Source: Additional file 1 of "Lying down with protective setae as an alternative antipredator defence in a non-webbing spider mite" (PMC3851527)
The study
The authors study how the citrus red mite Panonychus citri, a spider mite that does not build protective webs, fares against predatory mites. They manipulate adult females' posture on the leaf and their long dorsal setae (hairs), and record predation.

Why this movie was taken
After the seta-removal experiment, the authors filmed a starved adult female predatory mite, Euseius sojaensis, with untreated, hairy adult female P. citri on a grapefruit leaf square on wet cotton. Colours are natural; there is no fluorescent marker. The reddish mites are taken to be P. citri and the pale one E. sojaensis: a starved predator is transparent and turns vermillion after consuming prey. Adults of both species are at most 0.5 mm long. Single view, apparently through a stereomicroscope. The printed clock runs from 09:49:20 to 09:49:33 (03/07/11), about 13 s in 391 frames, so about real time. A vertical tick scale is overlaid, but its units are not given. The white area at the edge of later frames and the small striped object are not identified.

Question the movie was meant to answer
How do the predator and the spider mites behave when they are close to each other?

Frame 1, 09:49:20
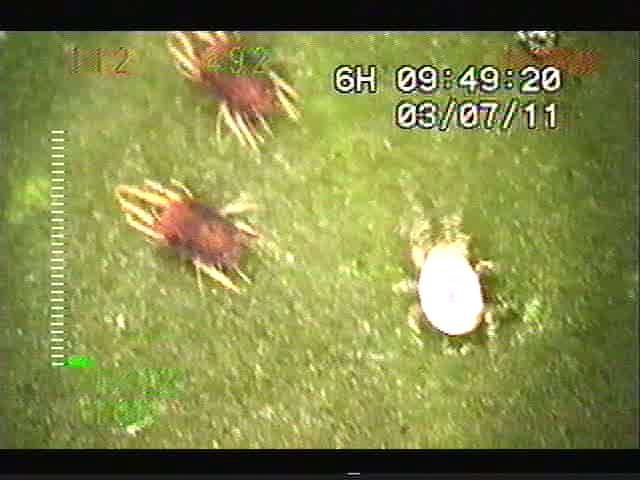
Three mites share a leaf surface that is both food and battleground. The two pigmented Panonychus citri females live by piercing leaf cells with their stylets and emptying them. With no protective web, they must rely on their own bodies, on posture or on escape when a hunter arrives. Their long dorsal setae could act as a spacer, keeping a predator's mouthparts off the cuticle, and that is what the seta-removal experiment tests. These females are untreated, so the movie can show what an encounter looks like with the hairs intact.

The hunter, Euseius sojaensis, is a phytoseiid. Phytoseiids have no eyes and generally find prey by odour and touch, using the front legs as feelers, then pierce it and suck out its fluids. This female's pale body fits a starved animal with no pigmented prey meal in her gut.

For now the animals are apart. The predator stands more than a body length from the nearer spider mite, forelegs pointing past it rather than at it. Both spider mites have their legs spread on the leaf, and their rear ends face roughly toward her side. The setae are barely resolved here, and a single frame cannot say who is walking or whether either side has detected the other.

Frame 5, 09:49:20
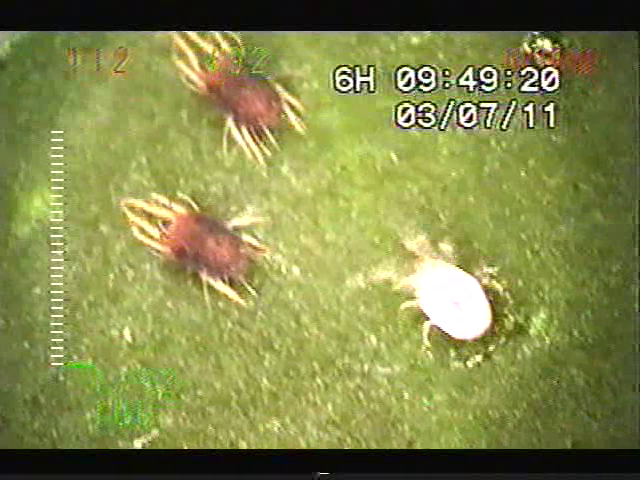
The predator pivots in place, swinging her front end toward the nearer spider mite in under a second. Her body axis rotates by a few tens of degrees while she barely moves across the leaf, so she is re-aiming rather than charging. Her legs step around the body, and one foreleg sweeps out to the side where the spider mite stands, its outline blurred by speed. In phytoseiids the tips of the first legs carry touch and chemical sensors, so this sweep probably samples the leaf surface and air ahead of her. Prey odour or leaf-borne cues could have prompted the turn, but so could the ordinary zigzag search of a hungry mite; one turn cannot separate them.

No contact has been made: about a body length still separates her foreleg from the prey's hind legs. Both P. citri females hold their stance, their small shift being shared with the whole leaf. They may not have detected her, or may be staying still despite detecting her.

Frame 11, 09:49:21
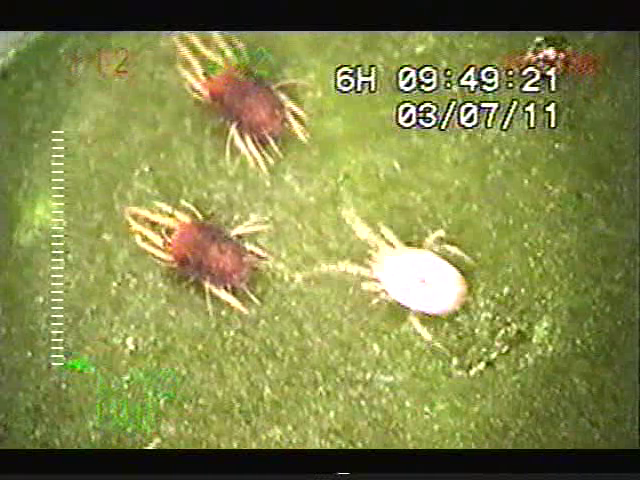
The predator now turns her re-aiming into an approach. In a fraction of a second she walks forward nearly half a body length while her axis keeps rotating toward the nearer spider mite. Her hind legs push against the leaf while the forelegs spread ahead in a wide V, one reaching toward that prey's rear and the other to the side of it. Phytoseiids typically walk on the last three leg pairs and use the first as feelers, so this spread probably searches a broad arc with touch and chemical sensors. A turn followed by advance fits attraction to prey cues better than a turn alone did, though undirected search could still produce it.

The leading foreleg tip now lies well under a body length from the prey's hind legs, with no clear contact. Any first touch would probably meet hind legs or rear setae before the body. Both P. citri females keep their stance and show no escape response.

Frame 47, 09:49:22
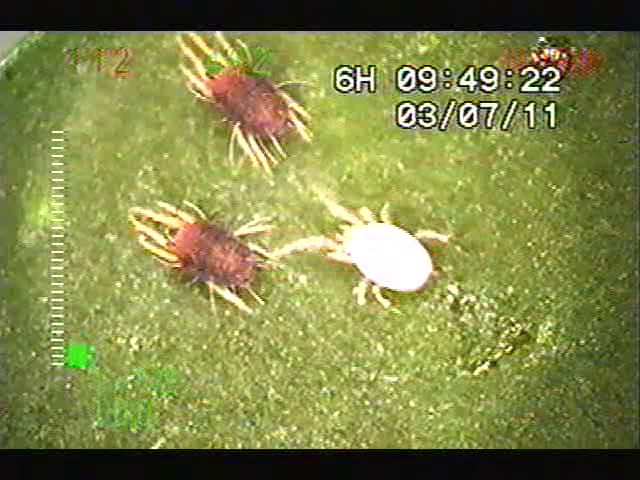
The predator slows from walking to probing, and her sense of touch probably now reaches the nearer spider mite. For most of this second her body creeps forward only slightly while the foreleg on that side works: it extends to the prey's hind legs, lifts back and swings aside, then comes down again as she steps forward, with its tip meeting a hind leg or rear seta. The view from above cannot separate a light touch from a near miss. Such tapping would let an eyeless hunter combine surface chemistry with texture before committing her mouthparts, which remain well short of the prey. Her other foreleg keeps sampling the open leaf toward the second female, so her search is not yet narrowed to one target.

The repeated reach to the same place strengthens the case for attraction over undirected search. Neither P. citri female flinches or walks; staying put could mean tolerance, a defensive posture or failure to detect her.

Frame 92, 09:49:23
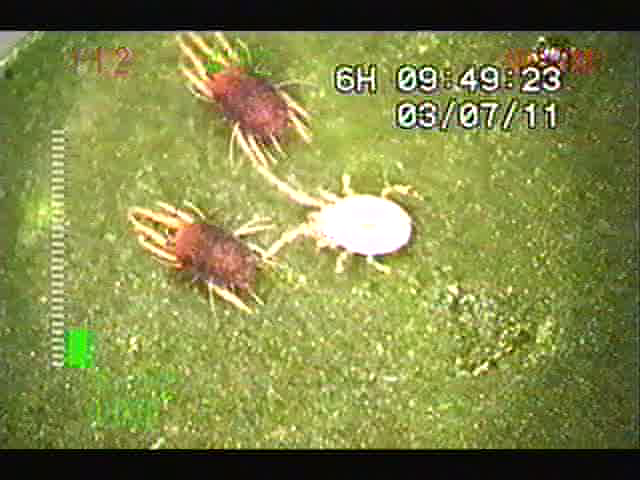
The predator now samples both spider mites at once without attacking either. She keeps one foreleg at the nearer female's hind legs throughout, bending it as her body pivots and steps by about a third of a body length toward the gap between the prey. Such a steady reach suggests sustained contact, though the tip could be resting on the leaf beside the prey.

She then almost stops walking while her other foreleg sweeps inward across the empty leaf. In the last fraction of a second it swings out to the second female's rear, its tip overlapping her trailing legs or setae. She is probably comparing touch and chemical cues from the two sides, so finding the first prey has not ended her search.

Her mouthparts remain about a foreleg's length from both bodies. Neither P. citri female walks or visibly changes stance, even with a probe at her rear. Failure to detect the predator now seems less likely for the nearer one, but immobility alone cannot show that it is defensive. Nothing yet tests whether setae block a bite.

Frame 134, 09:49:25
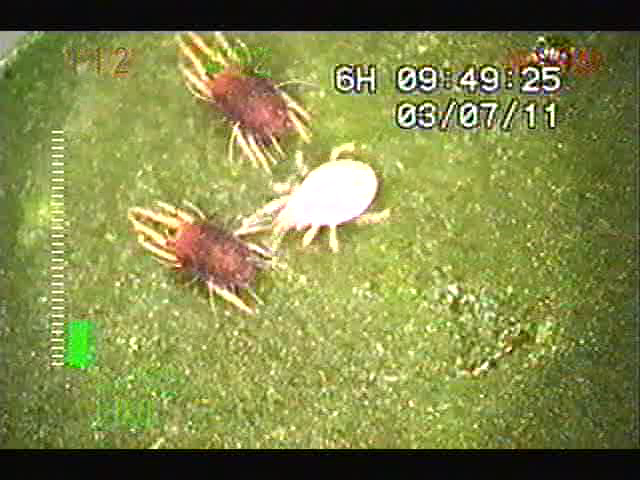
The predator now narrows her search to the nearer spider mite. She first withdraws the foreleg from the second female's rear and sweeps it back across the gap, her body almost still. As that foreleg swings over to join the other she takes a short step, then pauses for about a quarter of a second with both reaching side by side toward the nearer female's hind legs. The leading tip comes down at the base of a hind leg, within roughly a tenth of a body length of the flank. She then steps again and pivots by another 15 degrees or so, bringing the front of her body to a little under half a body length from that prey.

Probing and body alignment in alternation suggest that combined foreleg input is steering her, with paired probes perhaps helping her locate the body behind the legs and setae. Cues from the second female were evidently not enough to hold her there, but a brief touch cannot show that its setae repelled her.

Neither P. citri female walks away or clearly changes stance. The nearer one's stillness under such close probing fits a defensive posture better than before, though tolerance remains possible. No bite is visible, so the setae are still untested as a barrier to the mouthparts.

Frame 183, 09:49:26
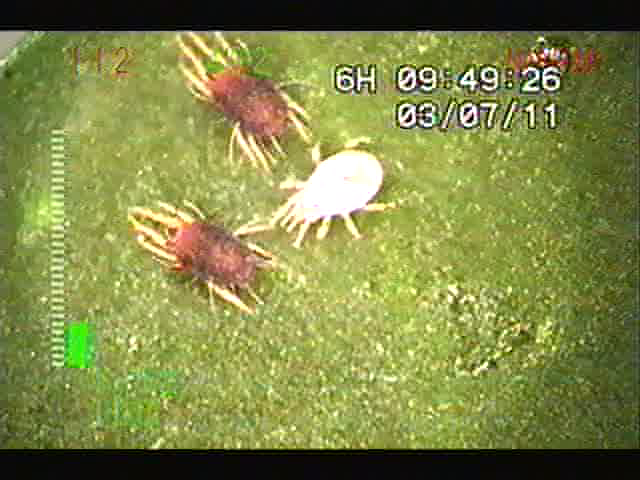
The predator stalls her approach, eases back, and loses her grip on the nearer spider mite's flank. Her front shifts sideways with the forelegs still reaching to the base of that prey's hind legs. Then she backs off, most of it within about a quarter of a second, by roughly a quarter of a body length in all. One foreleg stays stretched toward the same legs for a few tenths of a second and slides outward toward their tips as the body leaves. Both forelegs then sweep clear in a blur and come back bent and close to her own body, their tips no nearer than the ends of the prey's hind legs. With the forelegs short, she pivots by some 10 degrees toward the prey's rear half and begins to edge in again.

Holding one probe out while the mouthparts draw back, and then re-approaching, suggests hesitation rather than lost interest. Setae or legs touching her forelegs could cause it, as the spacer idea predicts. She could equally be repositioning for a better angle, and the setae are too poorly resolved to show which part she meets.

Neither P. citri female walks or visibly kicks, so the pause needed no overt defence. Without a lunge, the setae remain untested against a bite.

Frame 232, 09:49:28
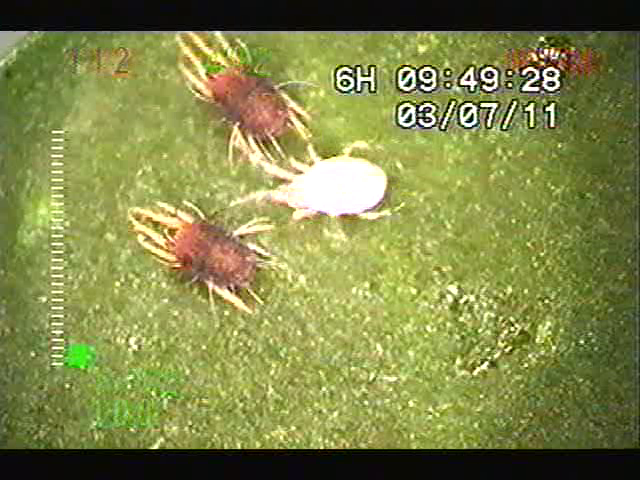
The predator makes a second close approach to the first spider mite, recoils from it, and turns her search back toward the second. With her forelegs bent short she edges in until her front is again a little under half a body length from the prey, among the tips of its hind legs, and lingers there for a few tenths of a second. She eases back, and then in little more than a tenth of a second her body jerks away and both forelegs fly off in a blur, her axis swinging toward the gap between the prey. One foreleg shoots out across the open leaf and swings to the second female's hind legs, where its tip overlaps them. The other reaches once more to the base of the first female's hind legs, folds, then extends into the gap. For a moment she is again sampling both prey.

The abrupt recoil after quiet contact suggests a touch response, so deterrence by legs or setae gains some support. Choosing between competing cues would also make her switch. Her mouthparts came to the level of the prey's leg tips, and the view from above cannot show whether she tried to bite a leg or met a seta.

Neither P. citri female walks or visibly kicks, so she turned away without any obvious counterattack.

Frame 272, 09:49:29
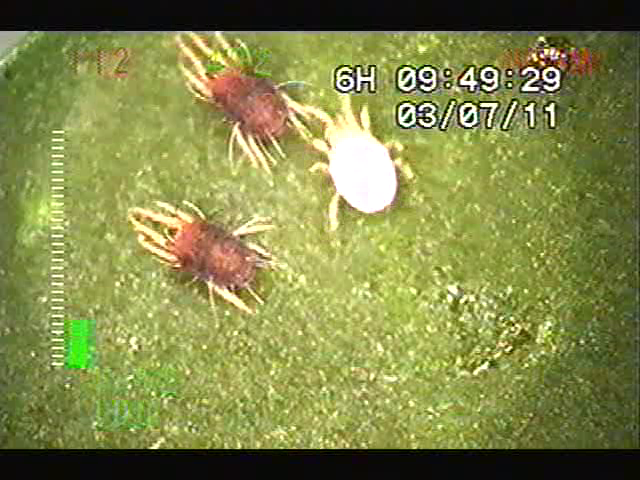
The predator gives up the gap between the prey and skirts the second female's rear, reaching her outer flank without attacking. She first draws back slightly from that prey's trailing legs, with her forelegs shortening as her rear swings away. Her forelegs then sweep so fast that they blur, and her body pivots by about 70 degrees within a second, turning away from the first female. Partway through, one foreleg stretches out to the second female's trailing legs again and is pulled off almost at once. It then settles against or beside her outer hind leg while the other probes open leaf ahead, and the predator steps forward alongside by nearly half a body length.

This looks like sampling a new angle of approach after reaches into the hind legs led nowhere. Meeting legs or setae probably prompted the detour, but she may simply be following the prey's edge or starting to leave. Her mouthparts stay clear of the prey's body, so the setae remain untested against a bite.

Neither P. citri female walks or visibly kicks, even as the second is probed from another side, which fits a held posture but does not prove defence.

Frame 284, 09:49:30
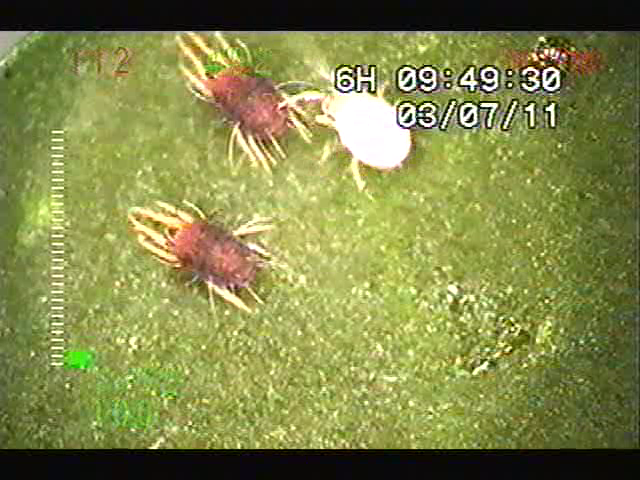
The predator turns her detour into another probe of the second female, this time from the outer side. In about half a second she steps forward by nearly half a body length, her trailing hind leg folding and replanting. She also pivots by roughly 20 degrees, bringing her front toward the prey's rear flank. The foreleg nearer that female lifts off the outer hind leg, arches over it, and comes down with its tip on or just above the rear margin of her body, where it then stays. The other foreleg reaches past the flank into open leaf.

Turning back this soon weakens my suggestion that she was leaving. She is probably following the prey's outline by touch to find a way past the legs and setae, and here a probe has passed over the legs to the body. Seen from above, the tip could be resting on a rear seta rather than on the cuticle. A long, thin, curved line that stands out from the same flank, finer than any leg, is probably one of the setae, and her foreleg works just behind it.

Her mouthparts remain short of the body, with no lunge. Neither P. citri female walks away or visibly moves a leg.

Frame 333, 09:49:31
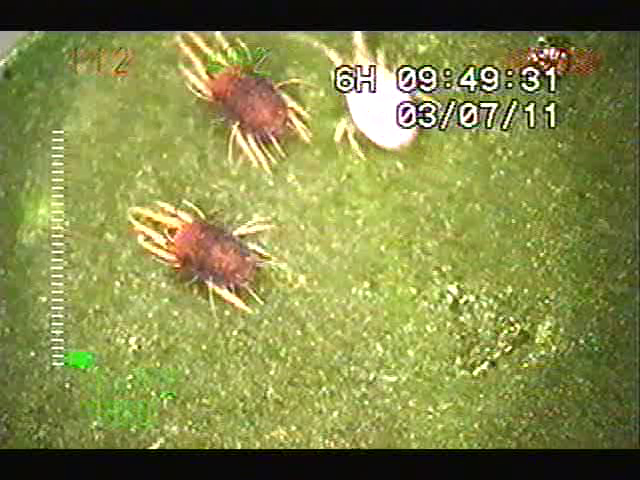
The predator makes her closest approach yet, then abruptly abandons it. She swings in line with the second female's rear and steps in until the front of her body lies among the tips of that prey's hind legs, about a fifth of a body length from the prey's body, with her forelegs reaching over or beside its rear. She holds there for roughly half a second, forelegs working, then pulls back, folds them and pivots by more than 45 degrees to face past the prey, the retreat and turn together taking about half a second.

So fast a reversal at close range suggests a touch-triggered withdrawal, and favours deterrence over idle switching between cues. Legs or rear setae are the likely trigger. One foreleg lies along the long curved hair on that flank during the hold, but the visible base of the hair does not bend and its outer part is covered, so the contact that turned her is unresolved and a failed bite cannot be excluded.

Neither P. citri female walks or visibly kicks, so any deterrence was probably passive. The second female's hind legs and the hair lie in the same places after the predator pulls away as before she arrived.

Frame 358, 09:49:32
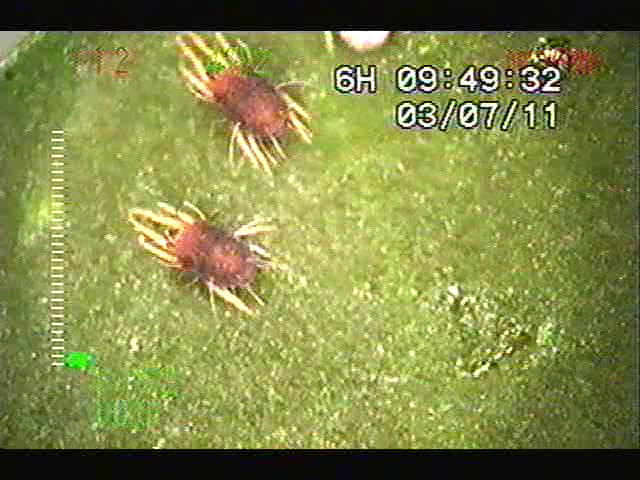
The predator turns her withdrawal into a sustained departure, walking past the second female's flank and almost out of view. As she starts, one foreleg is stretched far out over open leaf beside that female's front half, as if feeling for her once more. It is drawn in within about a quarter of a second without visibly reaching her. The predator then covers a little over her own body length in less than a second at a fairly steady pace, the visible hind leg trailing straight behind her before it too is drawn forward. Unlike her earlier retreats, this one shows no pause or pivot back toward the prey, which suggests she has switched from close inspection to walking search.

A starved hunter leaving two prey within reach strengthens the case for deterrence, probably by legs or setae she touched. Still, she could be circling toward the prey's front, and her forelegs are now out of view, so a renewed probe cannot be excluded.

Both P. citri females keep their stance as she goes. They show no visible injury, and her visible rear remains pale, so nothing suggests she has fed. The movie cannot separate the setae's contribution from that of the spread legs.

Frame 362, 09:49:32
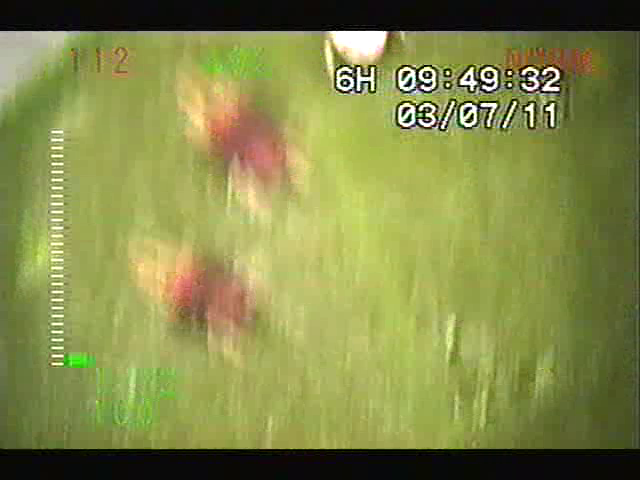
The predator keeps walking away from the second female, with no turn back. The whole leaf is being moved under the microscope, so both spider mites and the leaf marks slide and smear together, and this is not prey movement. The predator's pale rear slides less than they do, so relative to the leaf she has gained roughly a quarter of a body length in a little over a tenth of a second. That supports sustained departure over another pause to probe, although blur makes her pace uncertain and her forelegs are still out of view.

Her rear remains pale, consistent with a gut still empty of prey pigment. The two P. citri females hold their places relative to each other and to the leaf, so neither has run, but the smear would hide small leg or setal movements. Nothing here adds evidence on whether setae or legs turned her away.

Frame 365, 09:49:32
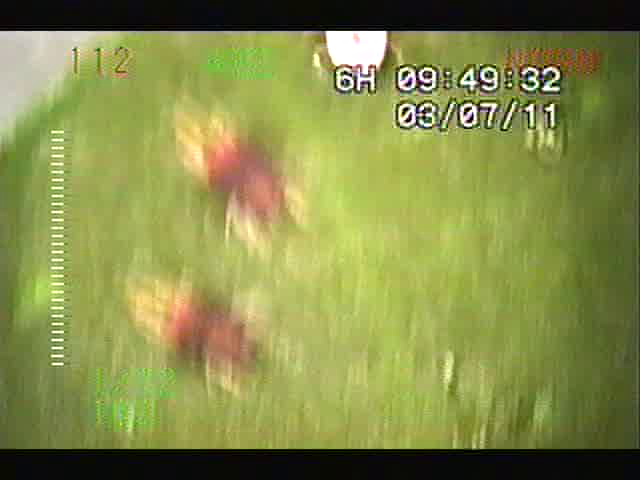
The predator keeps walking away from the second female, with no sign of turning back to probe. The leaf is still being moved under the microscope, carrying both spider mites along together, but her pale rear travels only a small part of that distance, so relative to the leaf she has opened the gap by roughly another quarter of a body length. Her hind legs now show on both sides of the body and have changed position, as expected if she is stepping, though blur and a brief hold in the recording prevent a reliable speed.

This continued departure weakens the idea that she is only circling for a new approach, but her front is out of view, so it cannot be excluded. A faint pigmented fleck in her overexposed rear is too small and ambiguous to indicate a prey meal.

Both P. citri females keep their spacing and orientation. They do not run once she leaves, but the smear would hide any small relaxation or raising of legs or setae.

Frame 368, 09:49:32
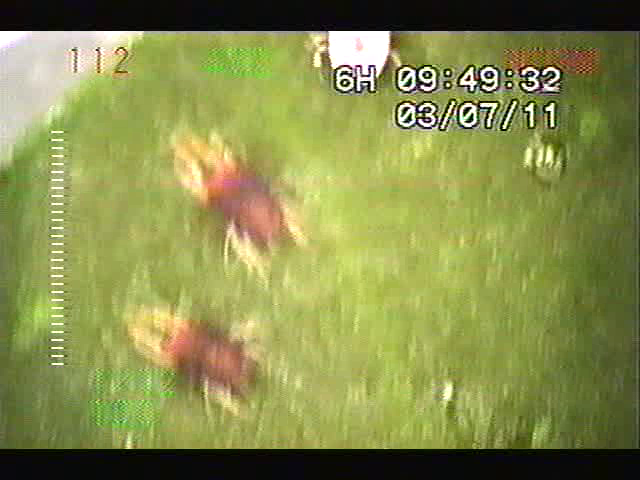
The predator keeps walking away, and both spider mites hold their stance behind her. The leaf is still being shifted under the microscope, but her pale rear moves much less than the two P. citri females do, so she has widened the gap to the second female by roughly another fifth of her body length. The visible leg on one side has swung to a new position, as expected if she is stepping. Nothing in her rear half suggests a turn back, though her front remains out of view.

With less smear, both females still show their legs spread, so neither has visibly relaxed or begun to run now that the predator has gone past. Their setae are unresolved in this blur. The small pigmented fleck keeps its place on the predator's rear as she moves, so it belongs to her body. A similar spot showed on her back before she reached either prey, so it is probably old gut residue or part of her body and not a meal taken here.

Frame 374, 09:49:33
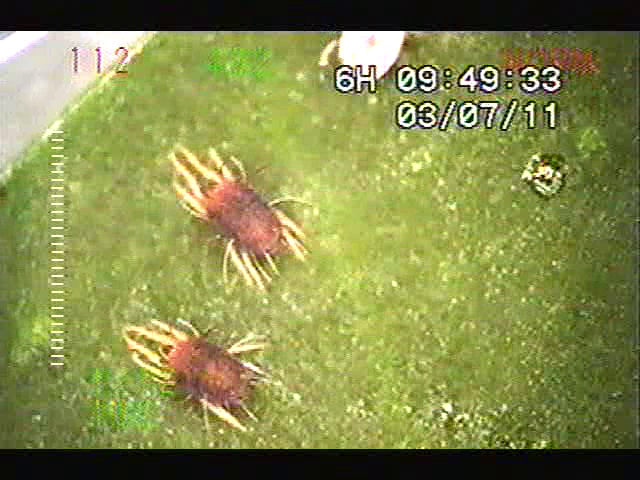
The predator is still leaving, but her hind end now swings to one side, so she is probably bending her course. Her rear has gained roughly another sixth of a body length on the second female relative to the leaf. The visible hind part of her axis has tilted, as if her front were turning toward the side that prey's head faces. That slightly reopens the possibility of circling, though her front is out of view and a mite's ordinary winding walk would look the same.

With the leaf nearly still, both P. citri females show the stance that blur had hidden. The front legs stretch ahead and the hind legs splay back beside the rear, where the predator did most of her probing. Fine lines projecting at their margins may be setae. Neither female has run or visibly relaxed, which fits a held, passive defence, but a top view cannot show how close the body lies to the leaf.

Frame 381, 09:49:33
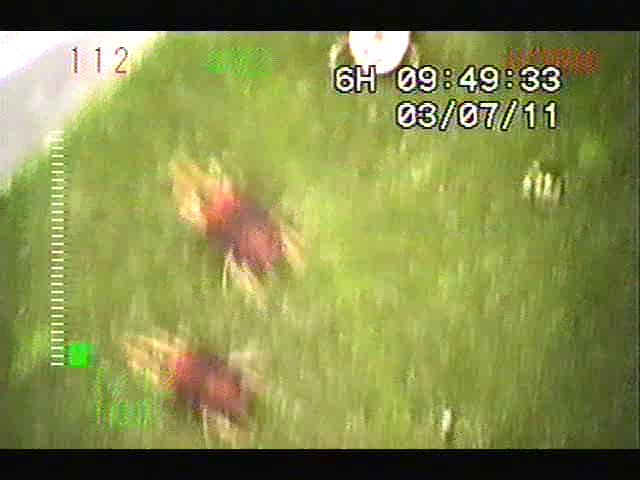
The predator straightens up and keeps walking away, which weakens my last suggestion that she was curving back toward the second female's head. Her rear, tilted a moment ago, swings back in line so that her hind legs show on both sides of a rounded hind end. That reversal within about a quarter of a second looks more like the side-to-side sway of a stepping mite, or a brief steering correction, than a sustained turn. Relative to the leaf, which is being shifted again, she gains roughly another fifth of her body length, much the same as in the interval before, so she has not clearly slowed. Her front is out of view, so I cannot tell what her forelegs are doing.

Before the leaf blurs, both P. citri females hold the same splayed stance with no visible step or leg movement. They neither flee nor visibly relax, consistent with a passive posture kept after contact ends, but the interval is too short to show how long it lasts.

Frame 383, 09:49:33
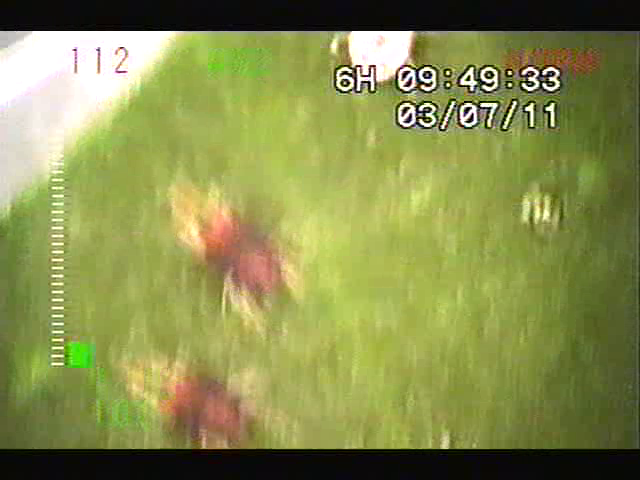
The predator is still walking away at much the same pace. The leaf is being shifted again under the microscope, but her pale rear moves only about a third as far as the P. citri females do, so relative to the leaf she gains roughly another fifth of a body length on the second female. Less of the hind legs shows beside her rounded rear, as expected if they are stepping, though blur and a brief hold in the recording make her speed unreliable. Her rear shows no turn back, but her front remains out of view.

Both females are carried along together with unchanged spacing and orientation, so neither has fled. The first female's hind legs are now leaving the view and blur hides the setae, so this moment adds nothing on whether legs or setae turned the predator away.

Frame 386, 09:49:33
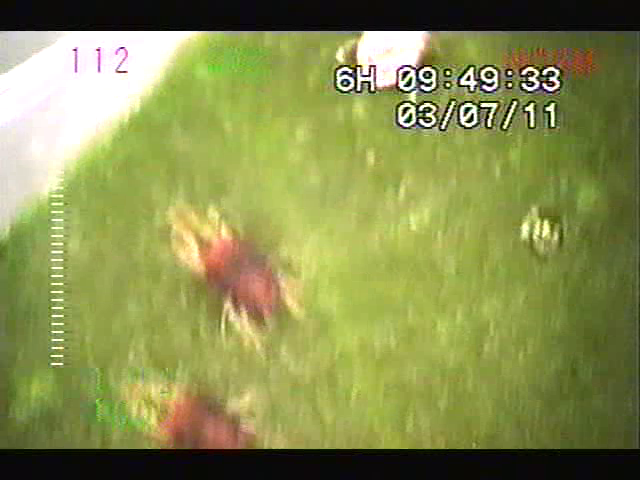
The predator keeps walking away from the second female, and her rear now also sways sideways, away from the side that prey's head faces. The leaf is still being moved under the microscope, but after correcting for its motion her rear gains roughly another sixth of a body length and shifts sideways by somewhat less. This could be the sway of stepping, or the start of a turn toward the prey's head side. As her previous tilt reversed within a fraction of a second, sway seems likelier, though her front is out of view. A brief hold in the recording makes her speed unreliable.

The second female, now less smeared, still has her front legs stretched ahead and hind legs splayed back. She keeps her distance from the first female, whose rear has left the view. Neither has fled, consistent with a stance held after contact, but the setae remain too blurred to assess.

